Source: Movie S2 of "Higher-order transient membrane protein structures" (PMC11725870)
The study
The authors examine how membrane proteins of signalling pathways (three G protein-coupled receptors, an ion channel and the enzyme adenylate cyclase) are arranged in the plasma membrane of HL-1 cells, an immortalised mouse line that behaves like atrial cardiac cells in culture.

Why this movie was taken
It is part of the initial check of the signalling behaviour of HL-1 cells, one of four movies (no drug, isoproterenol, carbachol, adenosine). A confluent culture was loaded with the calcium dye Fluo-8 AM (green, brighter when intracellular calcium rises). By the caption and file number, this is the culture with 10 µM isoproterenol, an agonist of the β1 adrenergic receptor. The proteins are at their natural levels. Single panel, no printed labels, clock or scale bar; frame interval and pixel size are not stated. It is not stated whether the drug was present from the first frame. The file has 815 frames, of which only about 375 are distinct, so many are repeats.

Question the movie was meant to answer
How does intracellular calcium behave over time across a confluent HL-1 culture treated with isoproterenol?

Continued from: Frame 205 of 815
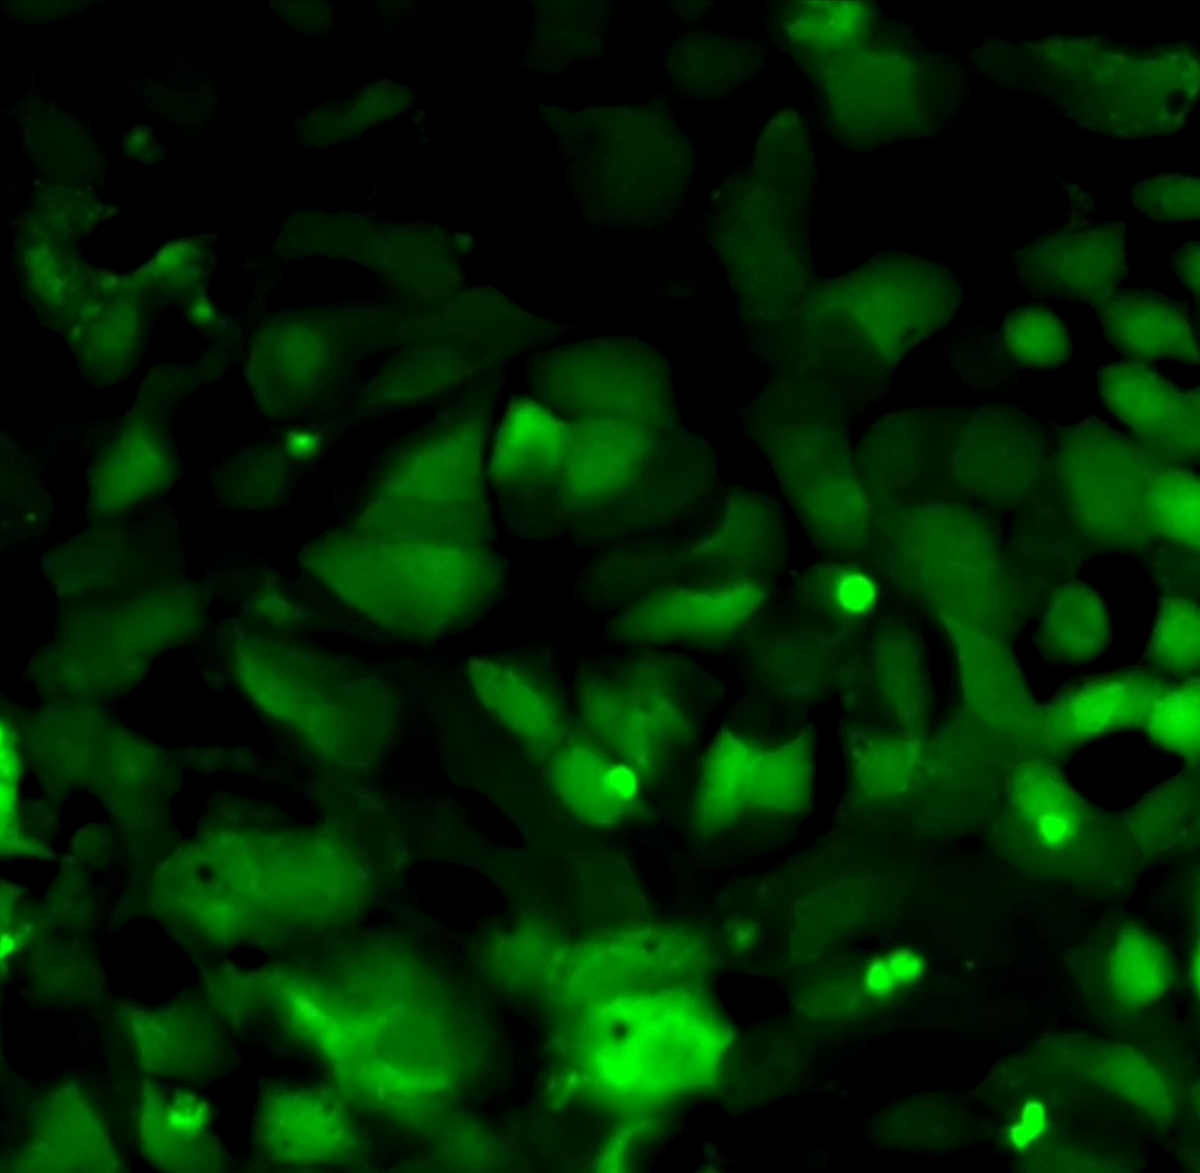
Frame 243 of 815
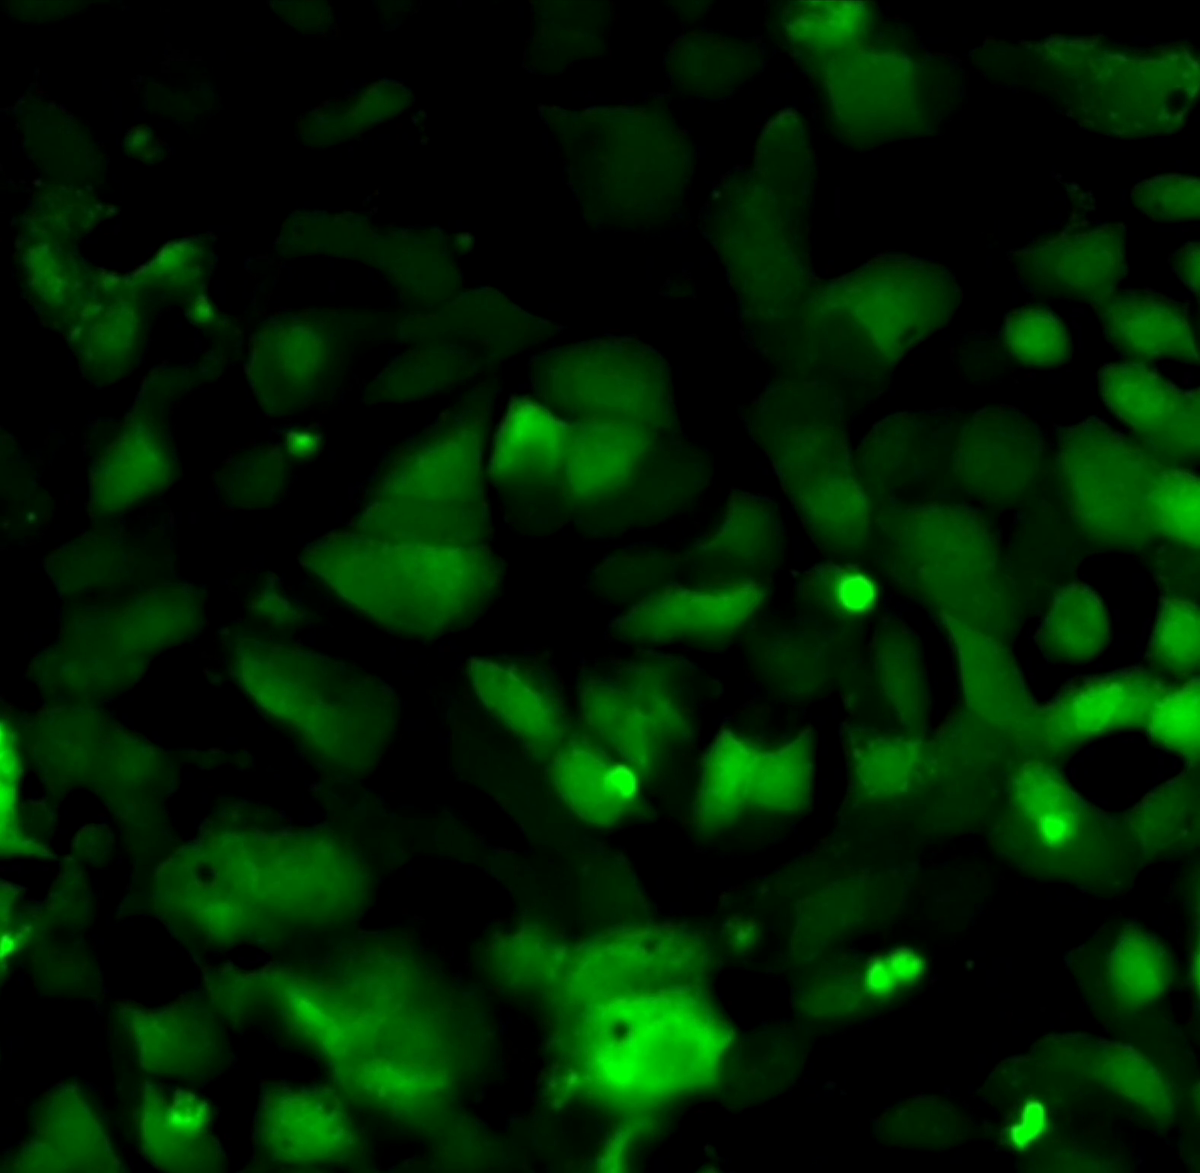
The sheet completes its fourth calcium rise and then clears it, without firing again. The far spread cells are still gaining Fluo-8 signal until about frame 209; after that, cells everywhere dim at a nearly steady rate, and some thin cells around the unlabelled gap approach the dark background by the end. SERCA and the sodium-calcium exchanger are probably removing calcium in all of them in parallel. The near-steady fall is not the exponential shape expected of an ideal low-affinity dye, perhaps because Fluo-8 binds calcium tightly and flattens the top of the transient. The thick cells fall too: the large one loses about a fifth of its signal.

The ring and rounded centre in that cell lose their contrast within the first 10 to 15 frames. Cytoplasmic calcium falls first while the nucleus holds its gain slightly longer, so the two even out. The same evening-out appears in many neighbours, as expected if nuclear calcium must diffuse back to the cytoplasm before SERCA can take it up.

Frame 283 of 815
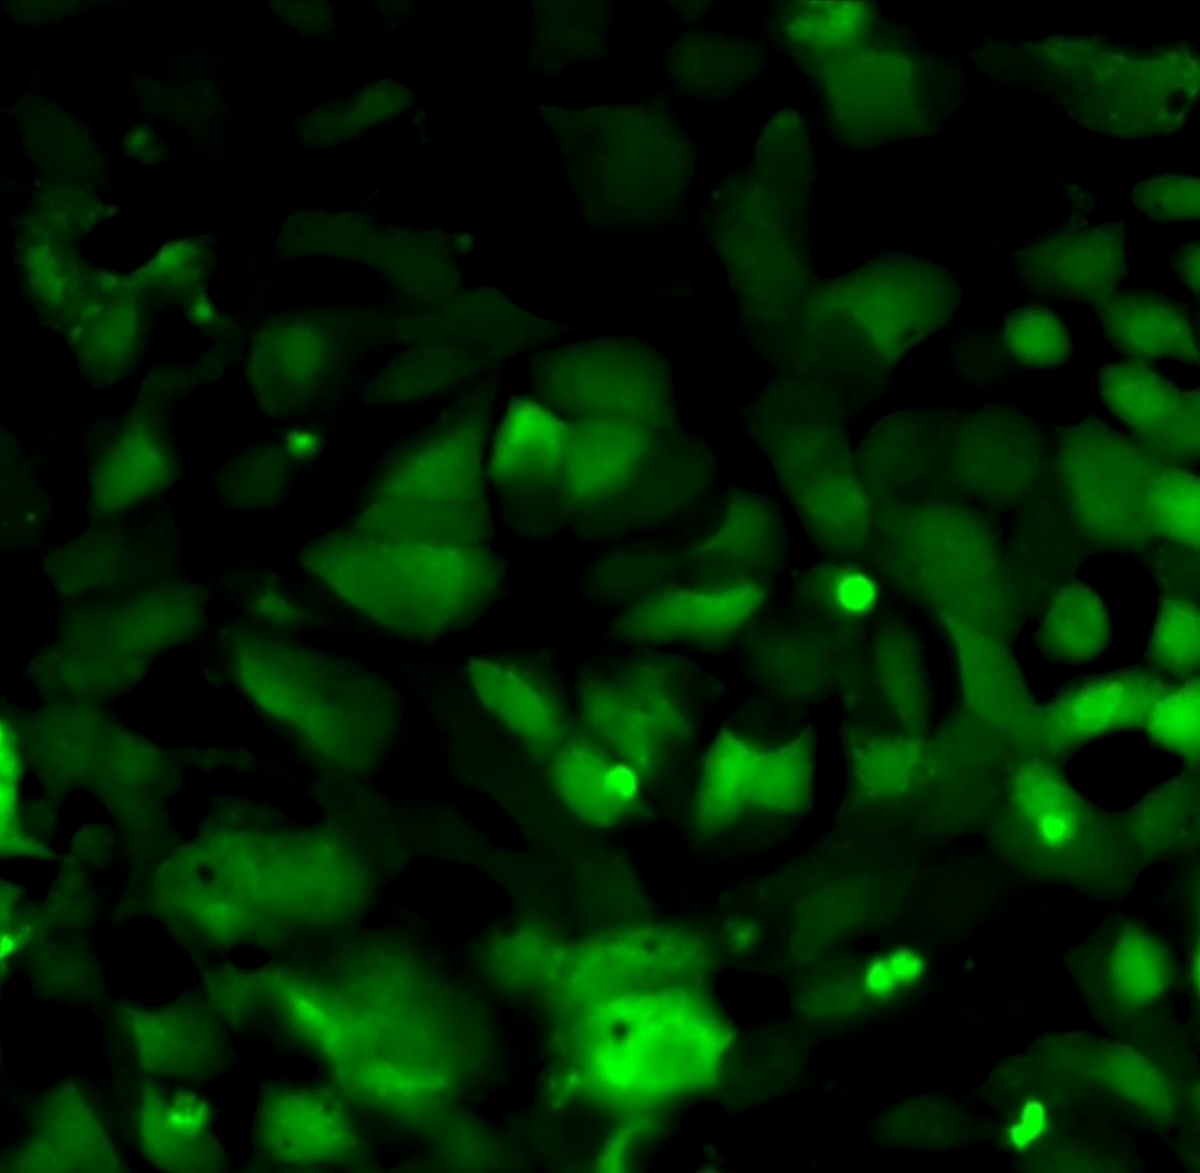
The sheet fires a fifth shared calcium rise. Cells first lose a little more Fluo-8 signal, reaching their lowest level about frame 255. The wave then enters on the same side as before, at the large thick and vacuole-bearing cells by frame 257, covers most of the field by 259 and finishes in the far spread cells by 263. Signal fades more slowly afterwards and ends slightly above where it began. The thin cells bordering the unlabelled gap emerge from near-black while the gap's centre stays dark, so the calcium change lies in the cells themselves.

The last four rises come 50 to 60 frames apart, which suggests a steady pacemaker, and new images appear at an even rate, so repeated frames do not create this rhythm. The rounded area in the large thick cell returns as a dim centre within brighter cytoplasm at the upstroke and softens again, supporting a nucleus that lags behind. The shorter spacing than in the untreated culture fits isoproterenol quickening the pacemaker.

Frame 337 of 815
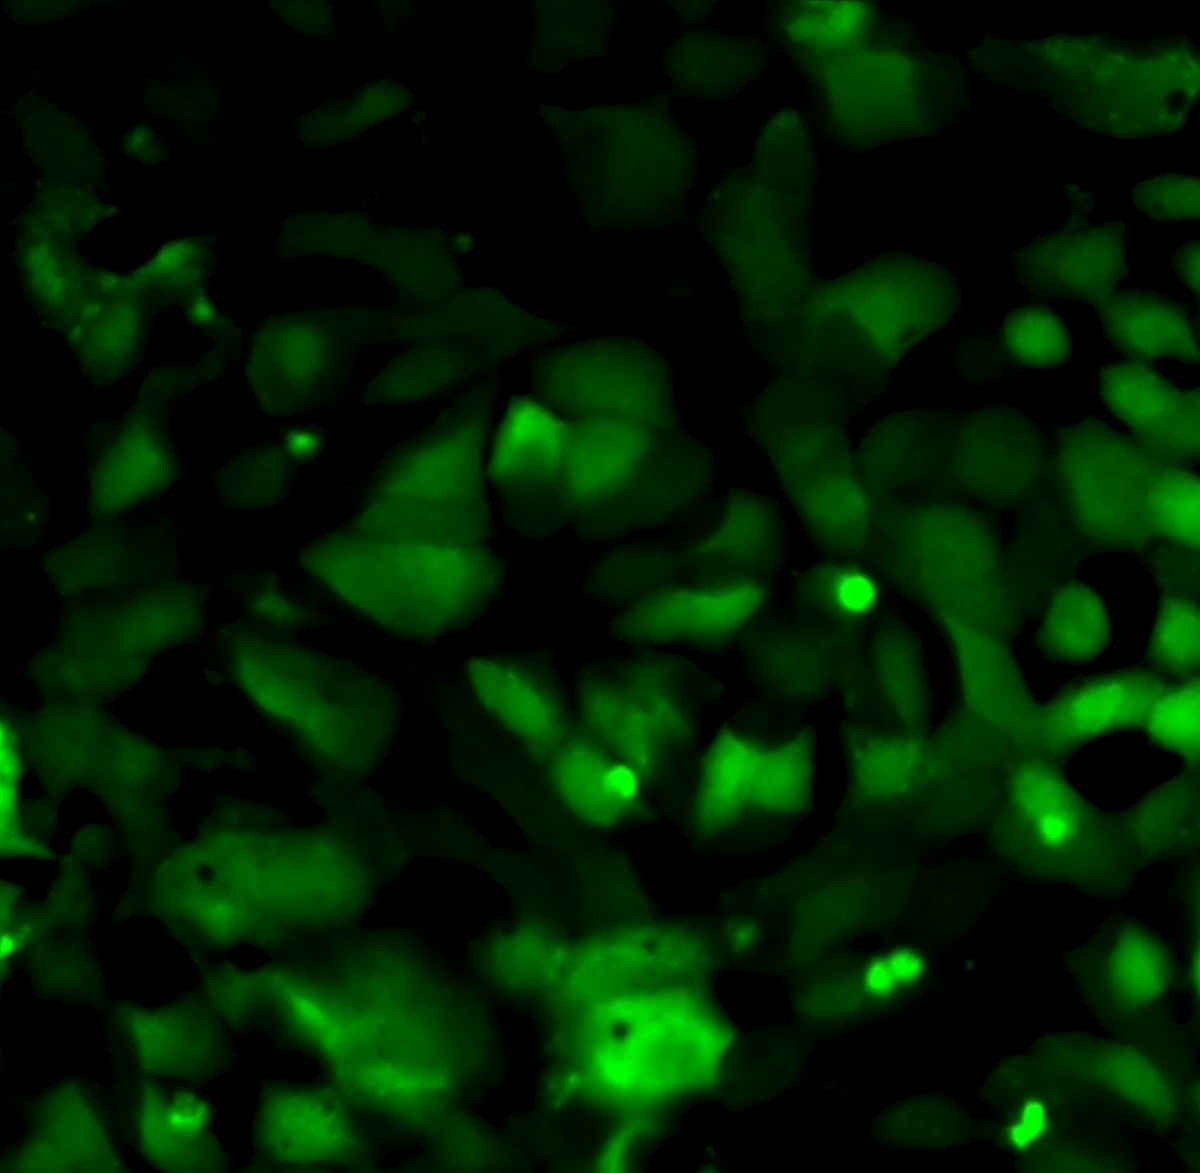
The sheet fires a sixth shared calcium rise, arriving about when the earlier spacing predicted, which strengthens the case for a sustained, regular pacemaker. The cells keep losing Fluo-8 signal over the first half until many thin ones almost disappear. From about frame 309 the rise starts along the vacuole-bearing side, sweeps the centre by 313 and reaches the far spread cells by 317. Signal then fades more gradually, ending near its starting level.

Because the rises keep returning to the same cells without obviously weakening, the sarcoplasmic reticulum probably refills enough between beats to support each new release. HL-1 cells carry the hyperpolarisation-activated "funny" current, which cAMP enhances (PMC13208127), and in mouse atrial preparations both that current and store release help set the rate (PMC4760437); calcium dye alone cannot separate them here. Decay occupies most of the cycle, but Fluo-8 itself binds calcium and may prolong it, so the slow fall does not directly measure SERCA or its response to isoproterenol.

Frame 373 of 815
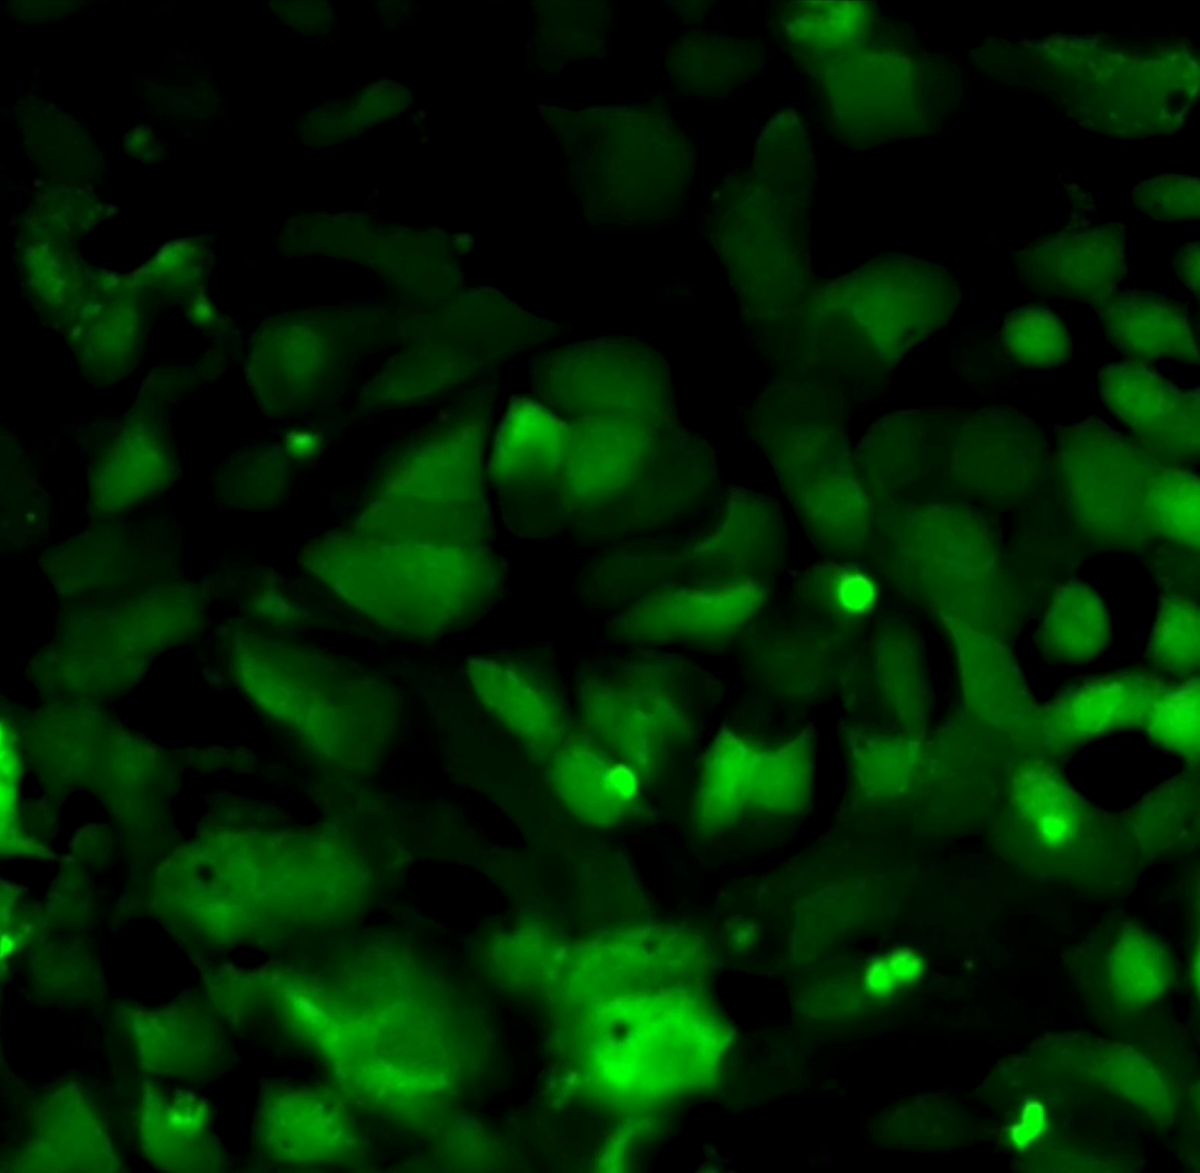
The sheet fires its seventh shared calcium rise, and this interval ends with the wave nearly across. For most of the interval the cells are still clearing the sixth transient, losing Fluo-8 signal little by little until many thin ones sink almost to black. The large thick cell begins to brighten at about frame 365, the rest of that side by 369 and most of the sheet by 373, while the far spread cells are still rising. In any one cell, so abrupt a rise after so slow a fall fits regenerative store release through ryanodine receptors, which outpaces removal by SERCA and the sodium-calcium exchanger.

At the rise, thin cell margins and strands appear around the unlabelled gap, leaving a smaller dark core. Some of what looked empty is therefore cell whose resting signal lies below the display's black level, so the culture is more continuous than it seems between beats. The rounded centre of the large thick cell again stands out as its cytoplasm brightens first. The steady spacing gives no sign of progressive acceleration, but isoproterenol may already have been acting throughout.

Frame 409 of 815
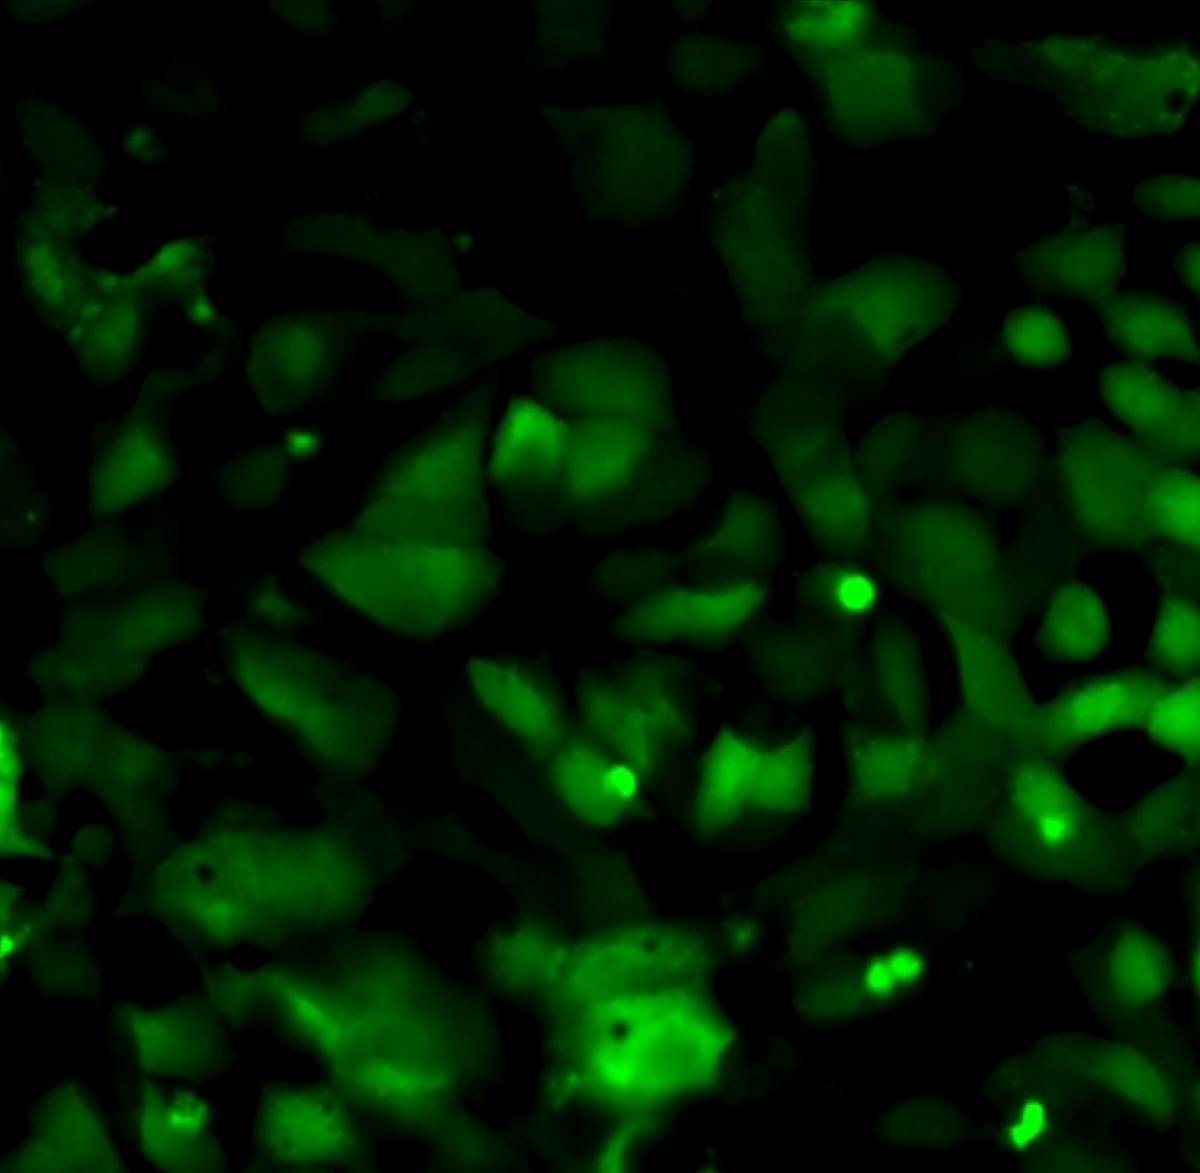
The sheet finishes its seventh calcium rise in the far spread cells and then clears it, without firing again. Fluo-8 signal falls gradually across the field, with no second step upward. The thin margins that appeared around the unlabelled gap at the upstroke sink back to black, so the gap seems to widen. The neighbouring cell outlines stay in place, so the cells are losing calcium signal rather than pulling away.

The fall takes far longer than the upstroke did: SERCA and the sodium-calcium exchanger are probably still removing calcium while the store refills. Per frame, signal falls nearly twice as fast as in the untreated culture of this study, which fits faster reuptake under isoproterenol if the playback rates match, although dye load and display level also shape the fade.

The compact, rounded cells along one edge of the field barely change here, and they have risen only by a few to about 13 per cent with earlier beats. A small transient is therefore present under their strong resting signal; weak coupling or release may explain its size.

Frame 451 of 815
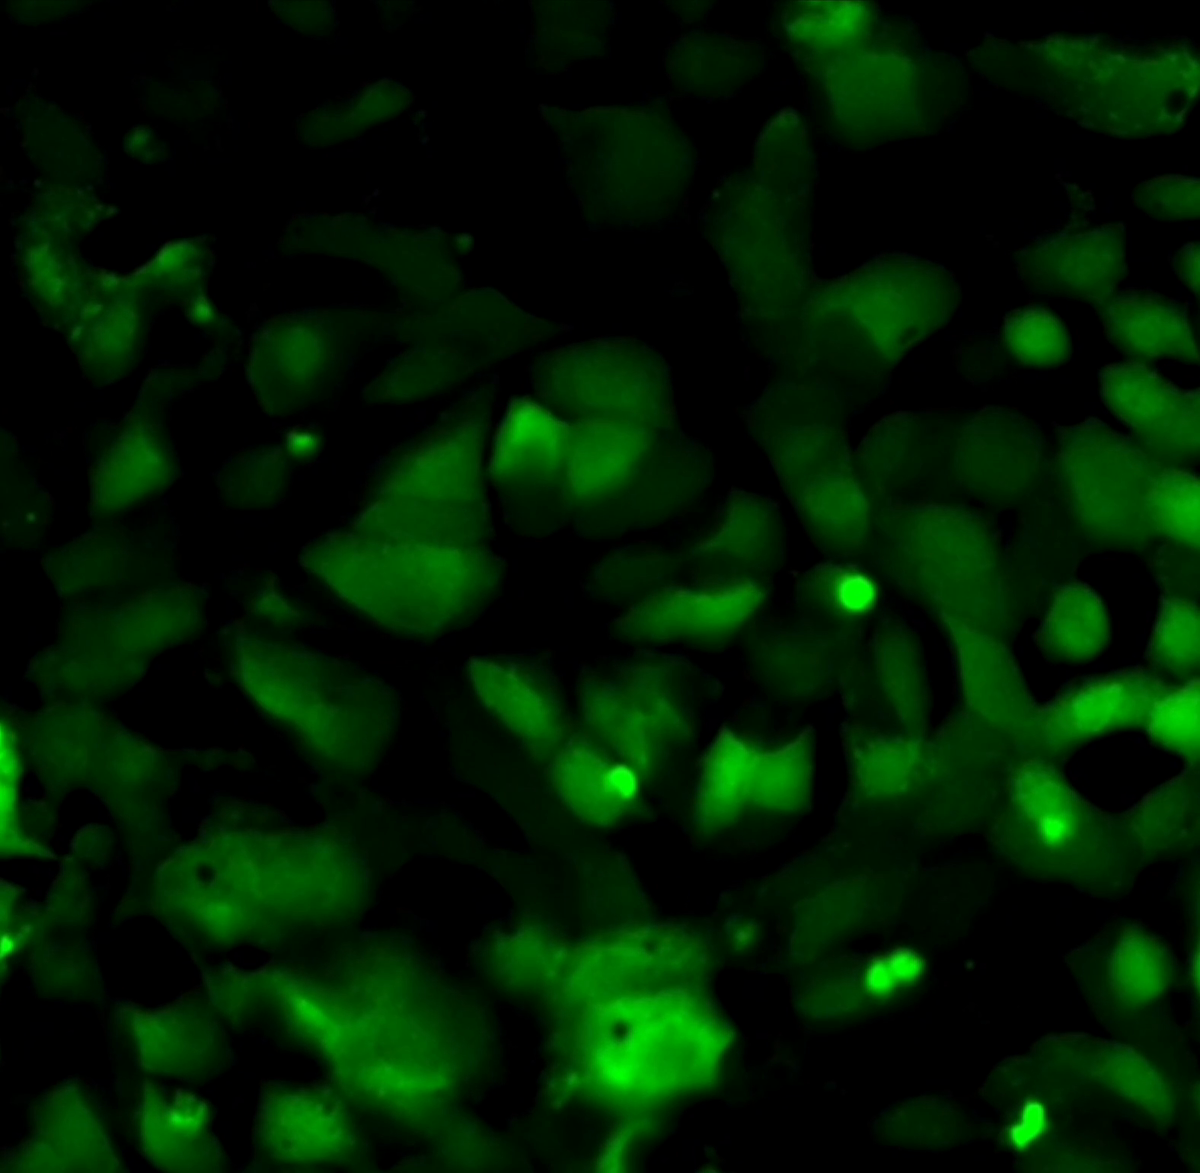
The sheet fires an eighth shared calcium rise, again 50 to 60 frames after the last, so the pacemaker holds its pace with no obvious quickening. The cells first finish clearing the seventh transient, reaching their dimmest near frame 421. The wave enters the vacuole-bearing side by frame 423, covers most of the sheet by 427 and ends in the far spread cells by 431; signal then fades gradually, still slightly above its starting level at the end. Thin margins reappear around the same gap, narrowing it to smaller dark cores. The same extensions returning after each release support a persistent layer of thin cell rather than new spreading.

In the large thick cell, an oblique ridge becomes distinct at frame 423, while flattened cells farther along the route are still dim. The cell fires early because it lies where the wave enters. The ridge is probably cytoplasm beside the nucleus: it brightens first and strongly, and blurs as nuclear calcium catches up and cytoplasmic calcium falls.

